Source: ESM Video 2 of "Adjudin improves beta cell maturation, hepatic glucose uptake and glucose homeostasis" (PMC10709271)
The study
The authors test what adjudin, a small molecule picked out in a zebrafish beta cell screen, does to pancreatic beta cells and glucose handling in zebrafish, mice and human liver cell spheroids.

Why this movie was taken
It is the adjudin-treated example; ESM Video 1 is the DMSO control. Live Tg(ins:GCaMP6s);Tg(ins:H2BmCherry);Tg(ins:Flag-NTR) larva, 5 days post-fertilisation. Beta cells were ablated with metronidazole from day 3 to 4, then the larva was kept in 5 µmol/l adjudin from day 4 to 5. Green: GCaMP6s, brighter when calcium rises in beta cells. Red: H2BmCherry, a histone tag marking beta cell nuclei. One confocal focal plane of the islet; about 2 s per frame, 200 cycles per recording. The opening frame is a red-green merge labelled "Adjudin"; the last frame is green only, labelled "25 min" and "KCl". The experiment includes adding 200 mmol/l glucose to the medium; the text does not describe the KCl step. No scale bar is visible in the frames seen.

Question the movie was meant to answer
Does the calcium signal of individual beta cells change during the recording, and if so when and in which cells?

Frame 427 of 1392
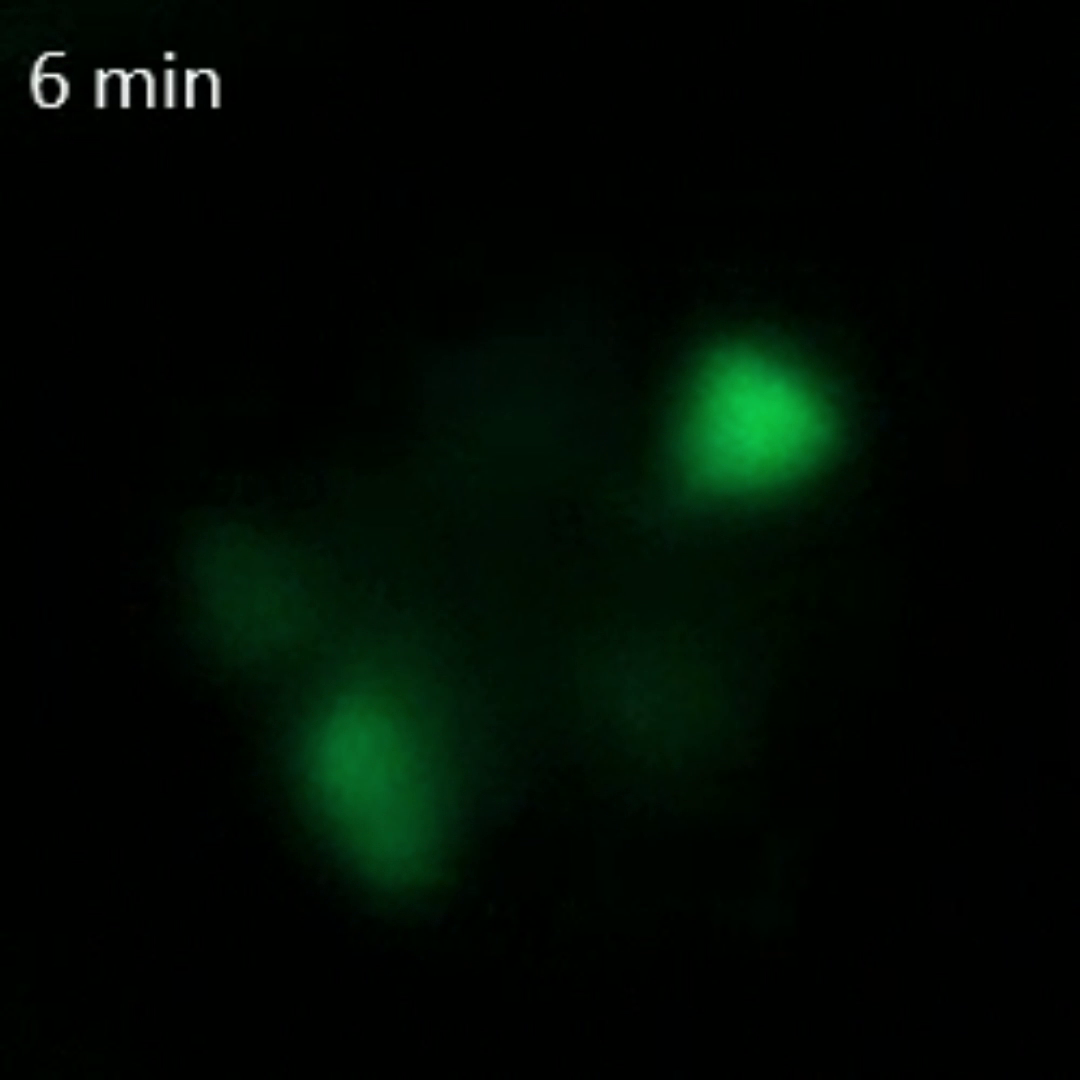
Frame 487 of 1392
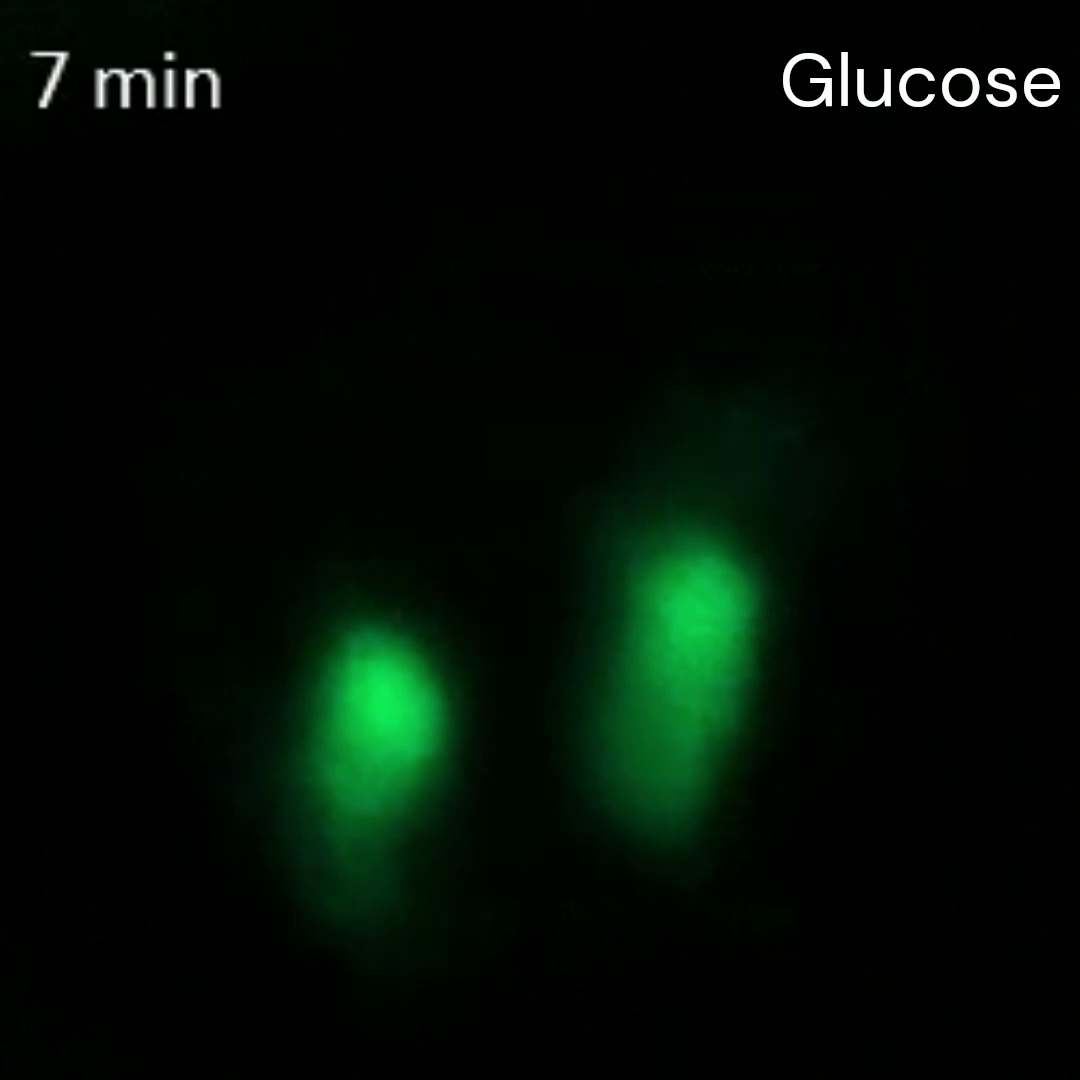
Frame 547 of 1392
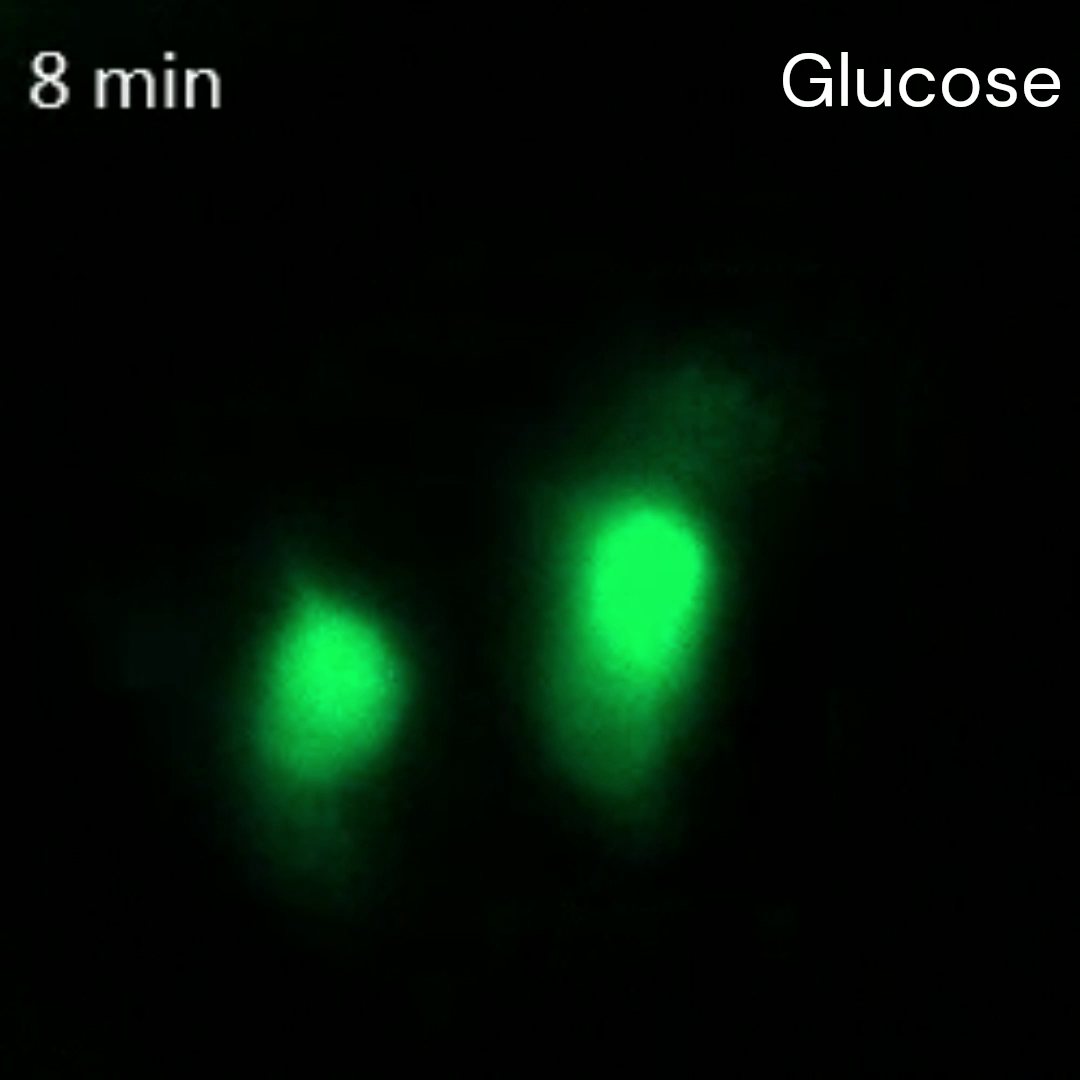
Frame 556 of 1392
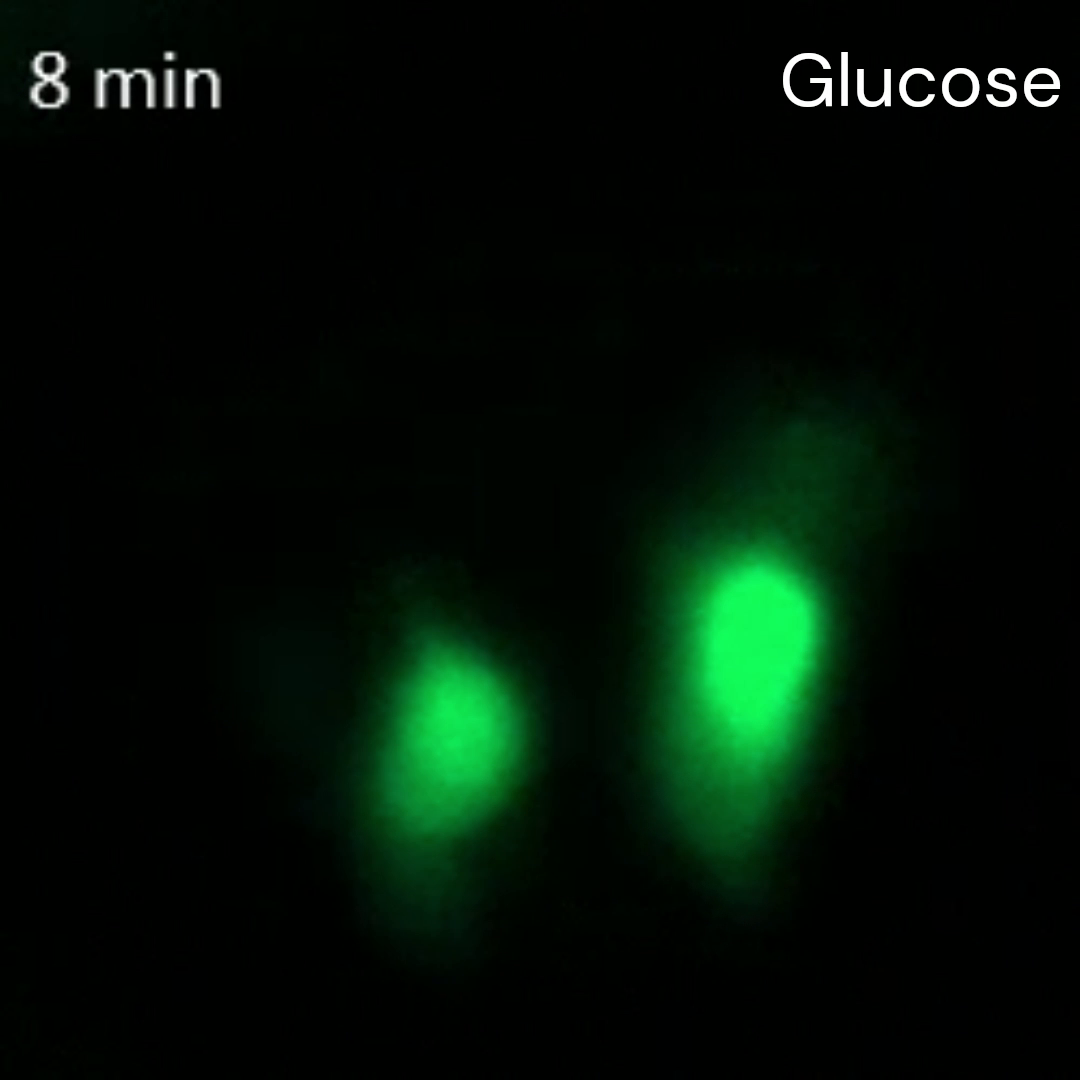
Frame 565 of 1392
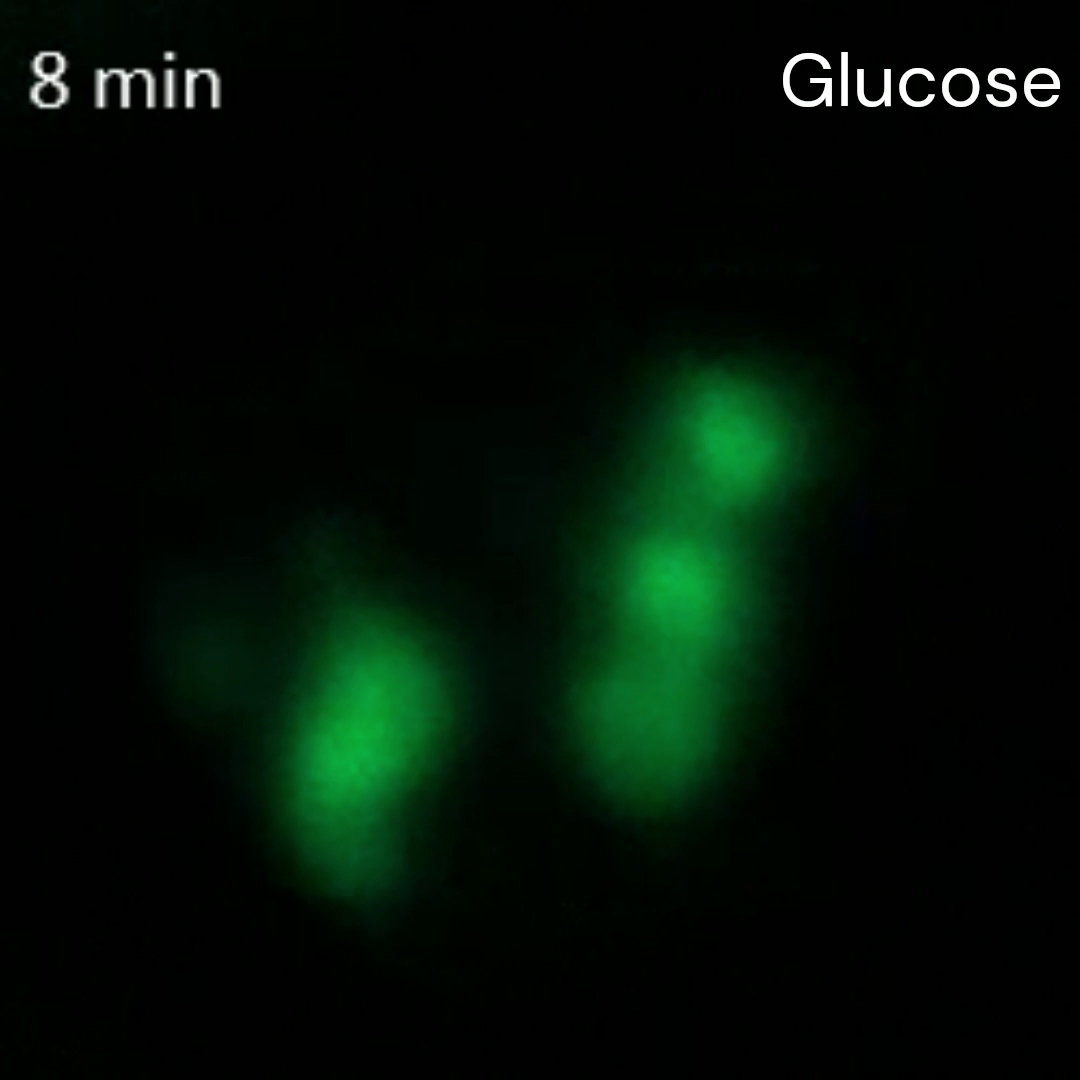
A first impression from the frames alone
One beta cell rises steeply to saturation within a minute of glucose while its touching neighbours do not follow. Seen: just after the Glucose label the responder is a dim bridge (frame 515). By frame 547 it is saturated, and it stays so through a sideways slide, while the lower neighbour rises much less. In frame 487, with the upper cell similarly lost, the same area was bright but not saturated, so focus alone explains this poorly. Established: glucose closes K-ATP channels and opens voltage-gated calcium channels, and beta cells in intact islets are usually coupled by gap junctions. Inference: one glucose-competent or unusually excitable cell acts alone in a sparse regenerating islet. The rise is fast for sugar that must diffuse from the bath and be metabolised, so spontaneous, osmotic or handling effects remain open.

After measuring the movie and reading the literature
One new beta cell lights up after sugar
In this one regenerating fish islet, one insulin cell brightens strongly after sugar is added, but shifting focus exaggerates the jump, its neighbours cannot be shown to stay silent, and the paper already shows this islet and probably plots this cell.

Beta cells turn glucose into calcium entry, so brightening after sugar suggests recovered function. The first reader saw one cell saturate soon after the Glucose label while touching neighbours stayed low.

First, what counts against it. The islet moves in depth throughout. The responder dips to 60 at frame 511 as the upper cell comes back toward focus, and clips by 526, but it had already been at 127-199 before the dip. Across frames 241-1050 it is anticorrelated with the upper cell (r = -0.69). That cell's dimming is focus loss, so its silence means nothing. The lower neighbour, which my first reading called flat, brightens from 29 to 75-90 in a steady plane and then falls to 53. The claim of a solitary cell is not supported.

The responder's own rise survives. The left-hand cells give a depth signature that predicts the upper cell's held-out brightness (r = 0.95; 0.77 in deep frames). Against matched frames the responder is more than twice as bright in 13 of 13 frames across two glucose episodes. Pre-glucose matches are loose, because no earlier frame is quite so deep; the later quiet frames match better. On the upper cell's brightness alone, 3 of 3 frames after glucose (168-248) exceed all 9 before (17-71). In the shallow plane, its haze goes from 25 to 122 and back to 27. Real calcium surges in this one cell of one larva are the best reading (inference, about 80%).

Cause is untested. A smaller bump precedes glucose. An image dip at frame 451 may mark the addition, about 45 s before the label, which would put clipping about 1.5 min after it. One DMSO larva showed no comparable surge, but no osmotic control exists. Coupling and adjudin's role cannot be judged here.

The paper already has this. Fig. 1i shows this islet with the right-hand chain lit, the text gives 59% responding cells, and the second adjudin row of Fig. 1k probably plots this cell: burst spacing fits, though the correlation is not specific and one pre-glucose bump in that row has no counterpart in my trace. ESM Fig. 1 shows a different, acute experiment. Asynchronous larval responses and partial responses of regenerated cells to the same bath glucose are in print.

Verdict: an ordinary, focus-inflated response already shown in the paper. Volumetric imaging with nuclear-red correction and a mannitol step would settle cause.

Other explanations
(a) Pure focus. For: r = -0.69 with U; clipped episodes are deep. Against: matched test and shallow haze. About 12% as the whole account; near-certain contributor to the 511-526 step.
(b) Spontaneous activity. For: bump at 343-373, repeat surges near 655, 733, 1033. Against: pre-glucose shallow bump is about half the later one (63 against 131 peak). About 18%.
(c) Osmotic or handling response. For: image dip at 451, motion from then on, R bright by 481-487. Against: one DMSO larva with an addition disturbance showed no surge, though its cells were dim. About 15%; no mannitol control exists, so it cannot be tested here.
(d) R acts alone because it is uncoupled. Needs in-focus traces of touching cells and a coupling test; neither exists. U and F are out of focus at the peak, L brightens, and X, readable, does not touch R. Not supported.

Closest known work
Nearest: PMC10709271 (source, opened): same islet, same response, probably the same trace; it does not comment on single-cell behaviour or focus.
PMC8370765 (opened, passages): same lab, regenerated beta cells, GCaMP6s, 200 mM bath glucose, 50% of pancreatic cells oscillate; npas4l mutants, no adjudin.
PMC6300091 (opened, passages): 5 dpf islets uncoupled ex vivo; gradual glucose gives delayed, non-synchronised signals; tissue movement prevented single-cell analysis in vivo.
PMC5610262 (opened, passages): 60% of 4 dpf beta cells respond to glucose ex vivo; heterogeneity with age.
PMC9506623 (opened, passages): mouse first responders, more excitable, less coupled, and they lead neighbours.
PMC9007585 (opened, passages): beta cells in intact larvae show activity coupling, a contrast.
PMC6546968 (abstract only): adult zebrafish islet transients poorly coupled.
Left as new: only the focus caution and the probable label-to-plot timing offset, both technical.

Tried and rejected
Whole-field intensity: mixes cells and depth. Repeated or spliced frames: each raw frame is held about 6 file frames (208 distinct images); no splice seen. True peak: not recoverable, colour channels clip together. Pure focus as the whole account: rejected by checks. 'L is flat within bleed-through' (my first reading): withdrawn after a check. Heat-map correlation as proof of cell identity: withdrawn as non-specific. Nuclear red as focus reference: absent after the title card. Gaussian fits at 556 (high residual) and late KCl not used alone; a check uses pixel means for R and L.

